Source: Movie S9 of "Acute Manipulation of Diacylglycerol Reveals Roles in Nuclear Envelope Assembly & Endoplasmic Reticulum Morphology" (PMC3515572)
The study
The authors acutely lower the lipid diacylglycerol (DAG), or its precursor PtdIns(4,5)P2, in cultured mammalian cells and in echinoderm eggs and embryos, and examine the nuclear envelope and the endoplasmic reticulum (ER).

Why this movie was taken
Unfertilised eggs have completed meiosis and are arrested in G1, so they let the authors look at the ER without cell cycle changes. A Lytechinus pictus (sea urchin) egg was microinjected with synaptojanin 1 (Syn1), a 5-phosphatase that removes PtdIns(4,5)P2. The caption gives 17 µg/ml Syn1; the related figure legend gives 1.7 µg/ml. Red is DiIC18, a lipid dye injected in an oil droplet to label the ER. Some eggs in the study also received YOYO-1 (green, nucleic acid); whether this one did is not stated. Single confocal view, 40X objective, room temperature. The caption states one image every 2 min, from 17 to 57 min after injection; the file has 25 frames, slightly more than that implies. No clock or scale bar is visible in the frames checked.

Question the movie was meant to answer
What does the ER of an unfertilised egg look like over time after Syn1 injection?

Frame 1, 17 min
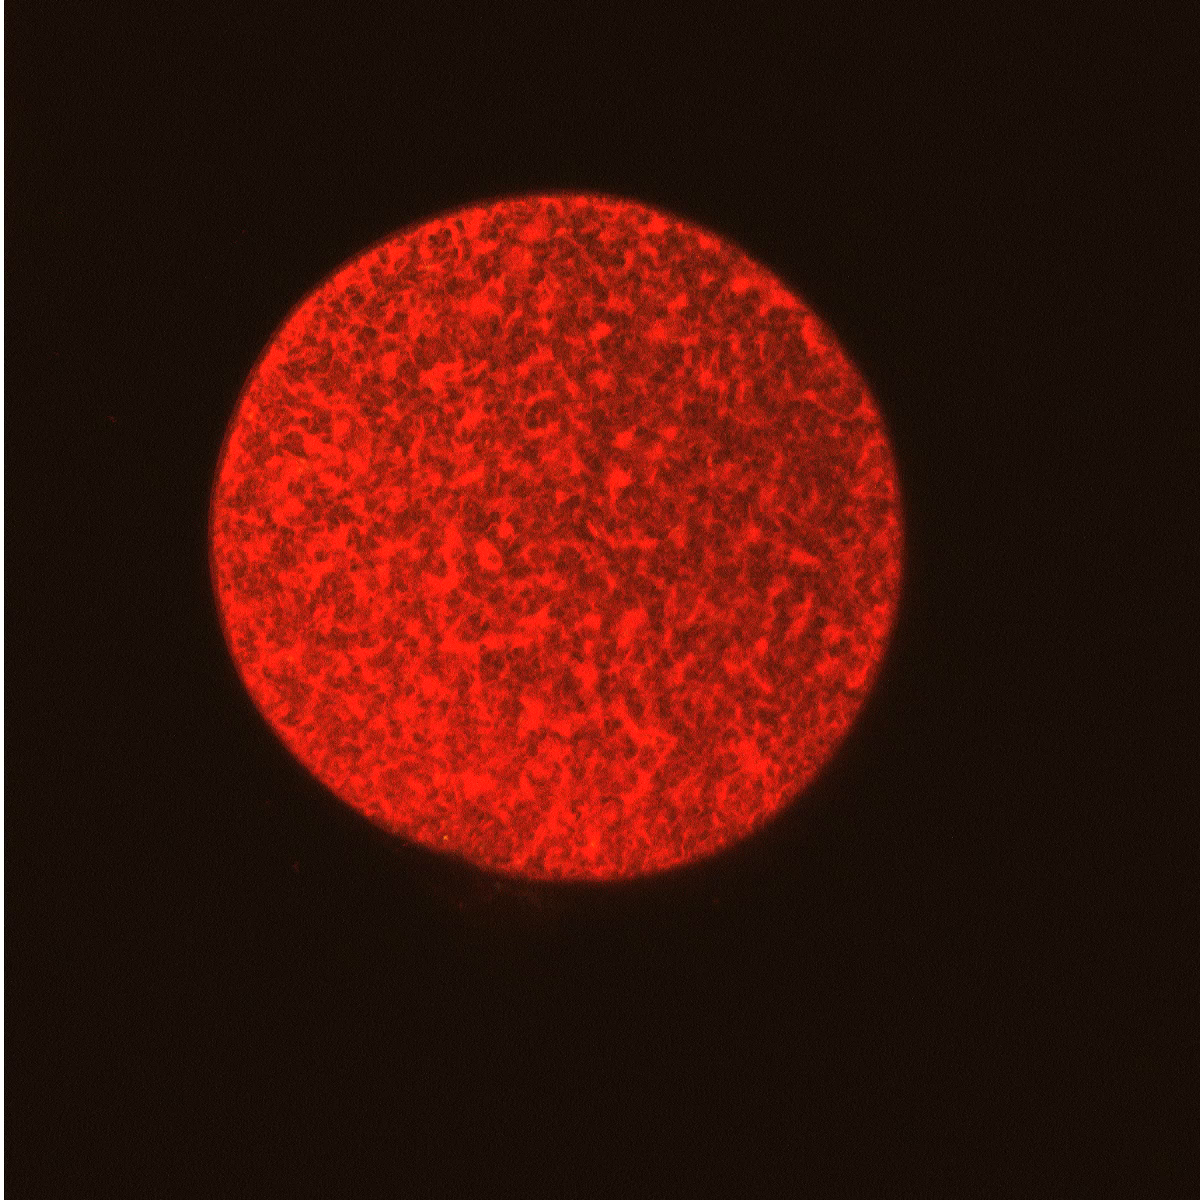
The endoplasmic reticulum of this unfertilised egg still runs through the whole cytoplasm as a dense meshwork 17 min after Syn1 injection. DiIC18 moves within membranes, and its spread from an oil droplet through other eggs of this species shows that their ER is one continuous compartment, mostly a polygonal network of tubules with few sheets (PMC6824487). In eggs the ER also stores calcium released at fertilisation. Here the dye has reached every region of the section, consistent with widespread continuity at least while it was spreading. Broader patches, either tubules too crowded to resolve or the first sheets, join thinner strands, and the small unlabelled gaps between them are probably yolk granules and mitochondria that the ER wraps around.

Syn1 strips the 5-phosphate from PtdIns(4,5)P2, leaving PtdIns4P, which the full-length enzyme's Sac1 domain can also attack (PMC4435004). This removes the substrate from which phospholipase C makes DAG, a cone-shaped lipid of negative curvature thought to help form strongly curved membranes and to favour fusion. The test is whether the ER keeps its architecture when this supply falls, in a G1-arrested egg where cell cycle remodelling cannot confuse the answer.

The egg is round and smooth-edged, with no sign of lysis. Dense patches take up only about 6% of the section, little more than in a Syn1-injected egg protected with added DAG. Without a pre-injection frame, I cannot tell whether they are normal or an early effect of Syn1.

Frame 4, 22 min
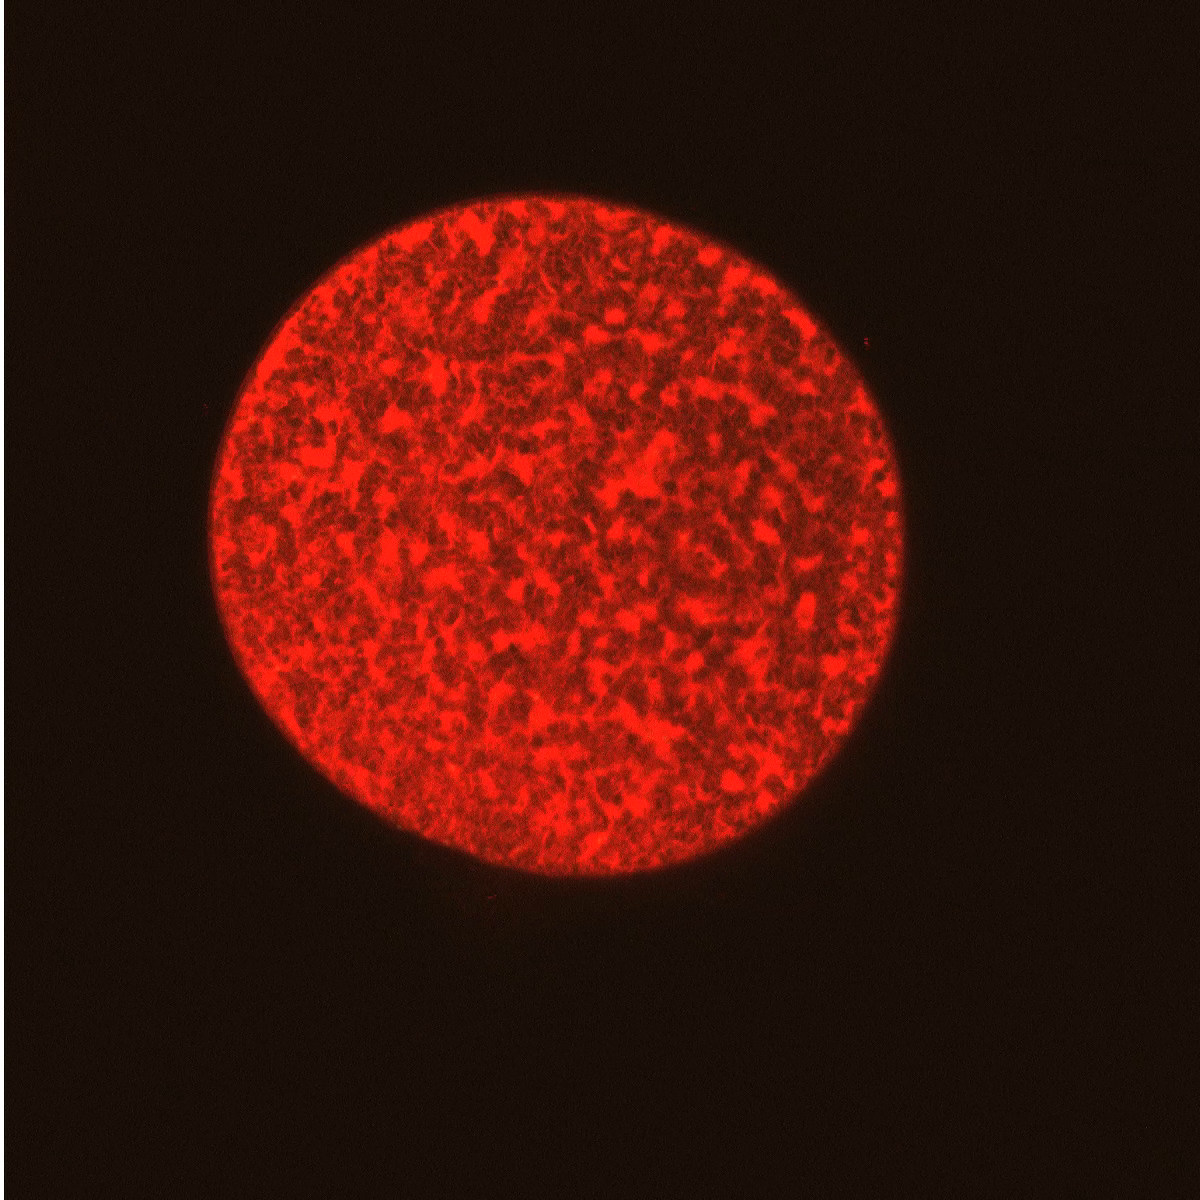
The ER is coarsening: over these 5 min its membrane gathers into more and thicker patches, from about 6% to 11% of the section, and the cytoplasm between them is left with less label. The change builds gradually from one frame to the next. It is clearest in the egg's interior and along one side, while part of the periphery still holds a finer mesh. Thin strands still join many patches, so the network has been reorganised but not obviously broken up.

Tubules and sheet edges are strongly curved, and in other cells keeping the tubular network joined needs continued fusion (PMC5021524). With less PtdIns(4,5)P2, and so probably less DAG, membrane may be collapsing from tubules into broader sheets or clumps. Destroying DAG directly with DAG kinase makes bright sheet regions build up in eggs of this species, whereas the ER of undisturbed eggs stays stable for hours (PMC6824487), so dye or time alone is an unlikely cause. DAG was not measured here. An indirect route through the cytoskeleton is less likely, because drugs against microtubules or actin did not produce such regions in these eggs (PMC6824487); calcium signalling remains possible. A small focus shift could add to the effect, though the steady trend makes it an unlikely full explanation. The egg stays intact, with one side slightly flattened.

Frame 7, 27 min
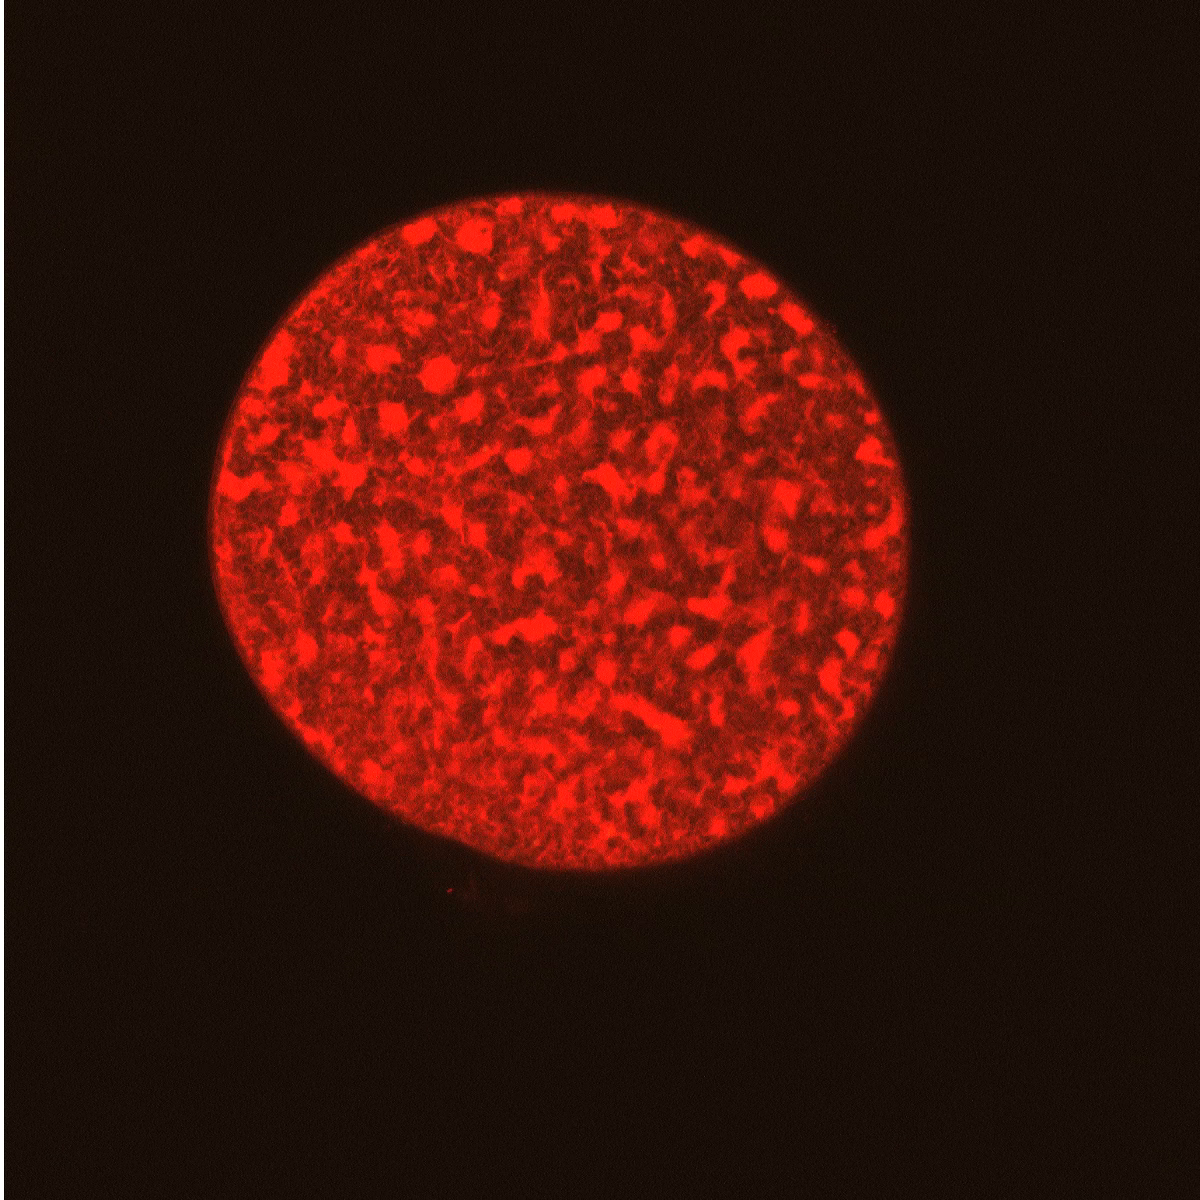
The ER membrane is now condensing into separate, compact bodies, a step beyond the thick patches at 22 min, and dense membrane takes up about 16% of the section. Several patches can be followed from frame to frame, including a rod-like one that becomes better defined and rounded ones that grow denser near the surface. This persistence makes focus drift a weaker explanation. The bodies probably enlarge by drawing in membrane from the mesh around them, perhaps with neighbouring patches merging, since the cytoplasm between them keeps losing label.

Compaction reduces the length of strongly curved tubule and sheet edge, as expected if the egg can no longer support it, though DAG loss remains an inference. Only some bodies round up: most are angular or elongated, typically about twice as long as wide, so they are not simply relaxing like droplets. Fine strands still radiate from some bodies, so tubules have not all gone; whether they keep the ER continuous would need a photobleaching test.

Coarsening now reaches the region that held a finer mesh, although the cortex beside the flattened side still lags. That unevenness could reflect Syn1 spreading from its injection site, which is unknown here. The egg remains intact.

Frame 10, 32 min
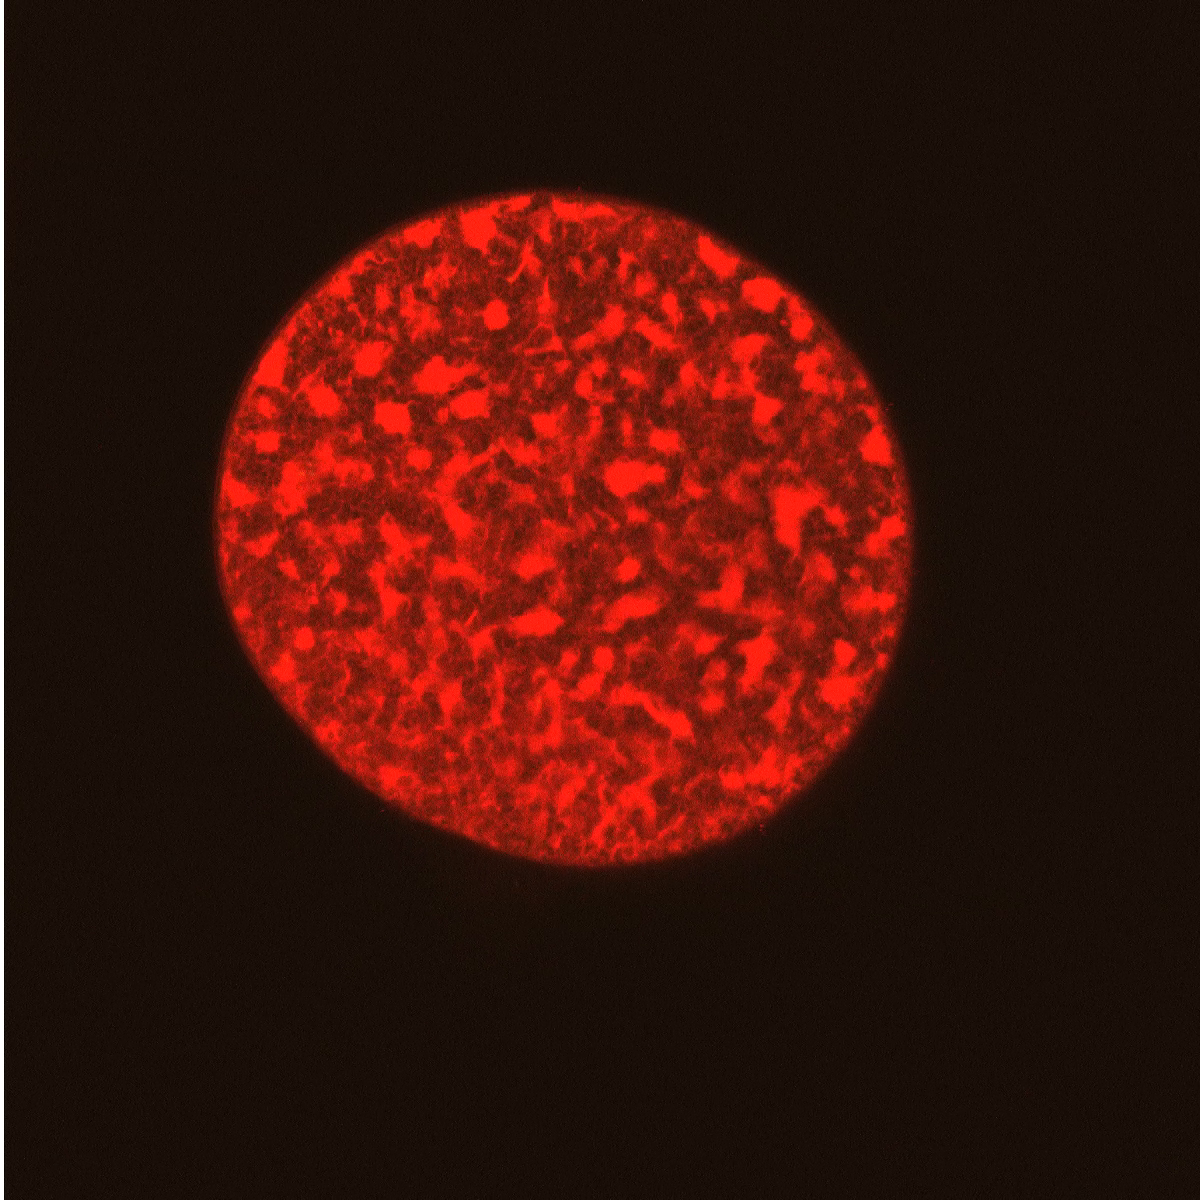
The ER keeps consolidating into large membrane bodies while the mesh between them thins, now most clearly in the half of the egg away from the flattened side. Many bodies hold their positions while some grow: a central patch becomes broader and more solid by 29 min and stays so, and patches near one edge come together into one large mass. This favours local gathering over long-range transport. Membrane could flow into the bodies through existing strands, which would need no new fusion; if neighbours truly merge, some fusion capacity remains despite Syn1. A single plane cannot separate merging from membrane arriving from above or below.

The rod-like body stays elongated and narrows, and many others keep drawn-out corners, perhaps held by the strands still attached to them. The lagging cortex now shows thicker strands and patches, so it seems to be following the same course more slowly. The egg remains intact.

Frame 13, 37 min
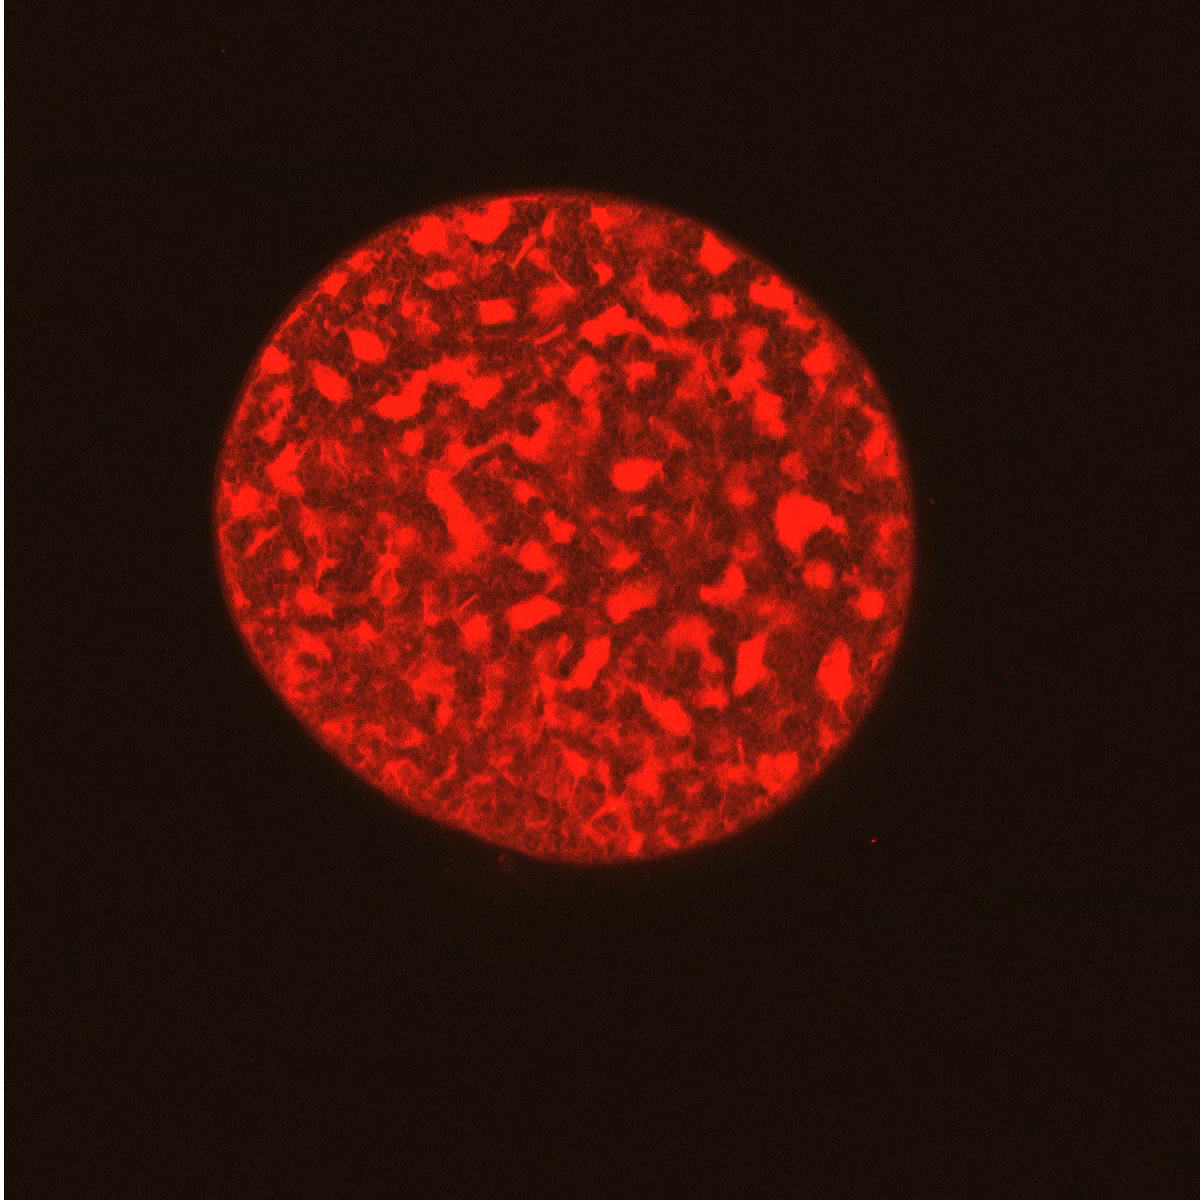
The ER bodies are now joining with their neighbours as well as growing in place, and the share of the section taken up by dense membrane is levelling off at about 19%. In the half away from the flattened side, three separate patches draw together by 35 min and form one arched mass by 37 min. Nearer the centre, a loose branched patch fills in to become a thick, elongated central body, and one of its branches remains as a strand reaching toward an irregular patch. The joining could be true fusion, or membrane flowing into strands that already bridged the patches, so it does not show that fusion machinery still works.

Other bodies compact: the rod-like body near the lagging cortex thins at one end and gathers into a thick lump at the other, and a hooked one on the far side becomes a solid lump. Yet a formerly round body turns blocky, so the ER is not simply relaxing into spheres like a liquid. Stacked sheets could resist rounding, as in DAG-depleted eggs of this species, where electron microscopy found them in such regions (PMC6824487), but this resolution cannot show them. Thin straight lines stand out near the surface away from the flattened side, possibly sheets seen edge-on. Fine strands persist, and the lagging cortex keeps its looser mesh. The egg remains intact.

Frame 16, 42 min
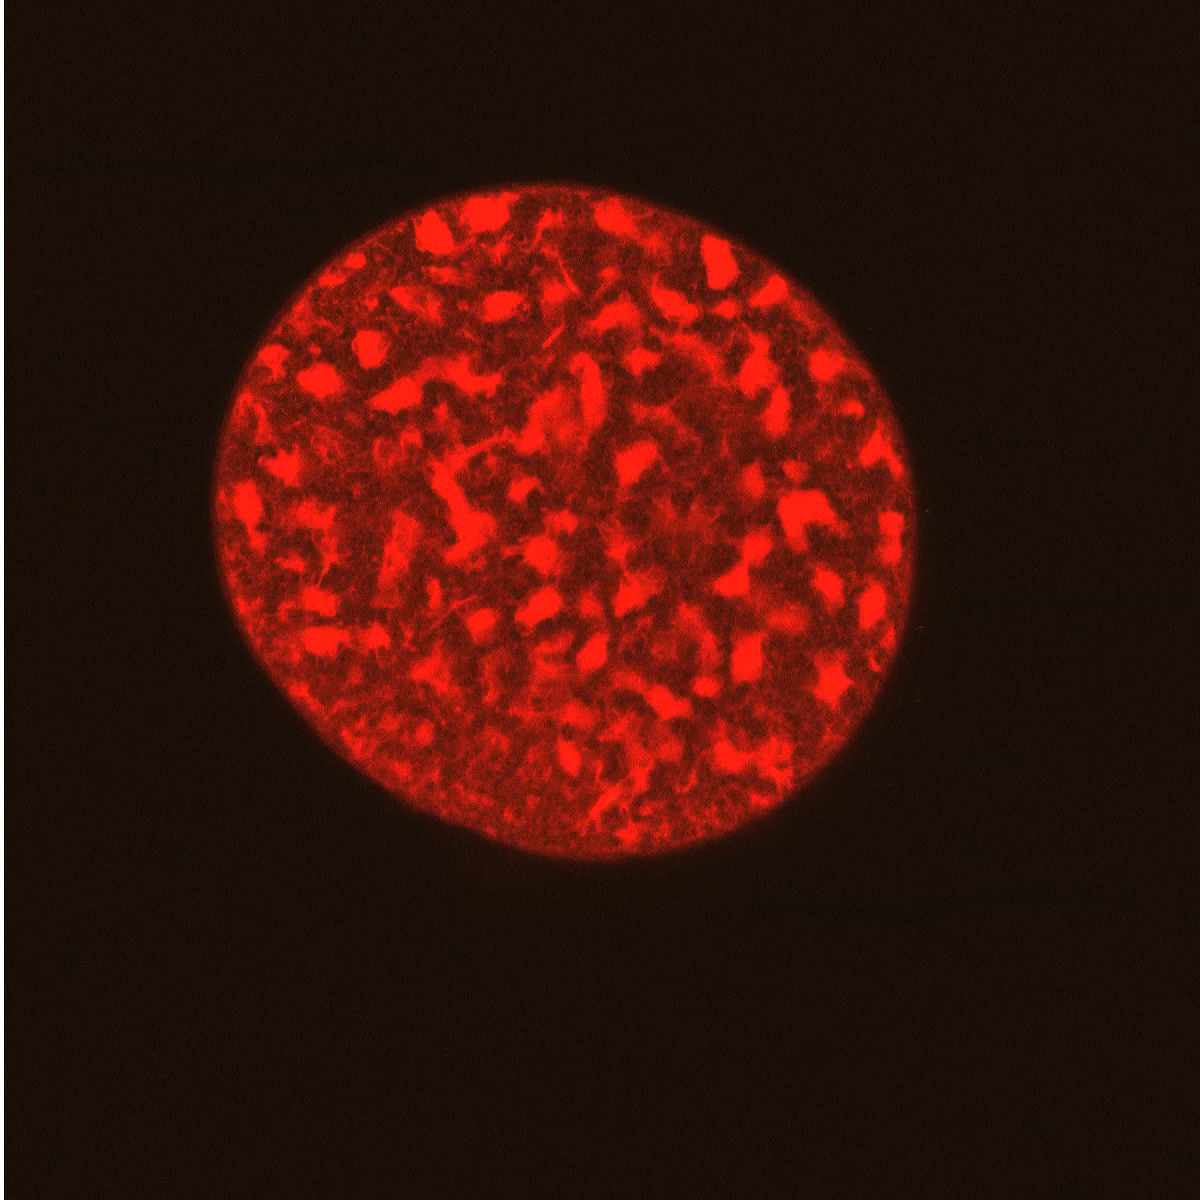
The ER bodies are now mostly reshaping and reconnecting rather than steadily enlarging: dense membrane stays near 20% of the section. Near the egg's centre, an upright elongated body becomes distinct by 39 min and sits against an irregular patch. The strand from that patch to the elongated central body lasts through 42 min. It was already present at 35 min, so it is probably a remnant of the earlier network, and membrane could still pass along it, although continuity is untested.

Inward of the flattened side, a few compact bodies form from 39 to 40 min, probably drawing on the local mesh. The cortex itself does not catch up: its mesh loses label but stays finer than elsewhere, with little gain in contrast.

Consolidation is not one-way. The arched mass in the opposite half thins between its ends, and the large body that filled in from a hook by 37 min opens again into a horseshoe. Some of this may be bodies turning or shifting through the plane, but the earlier joins should not be read as permanent fusion. The egg remains intact.

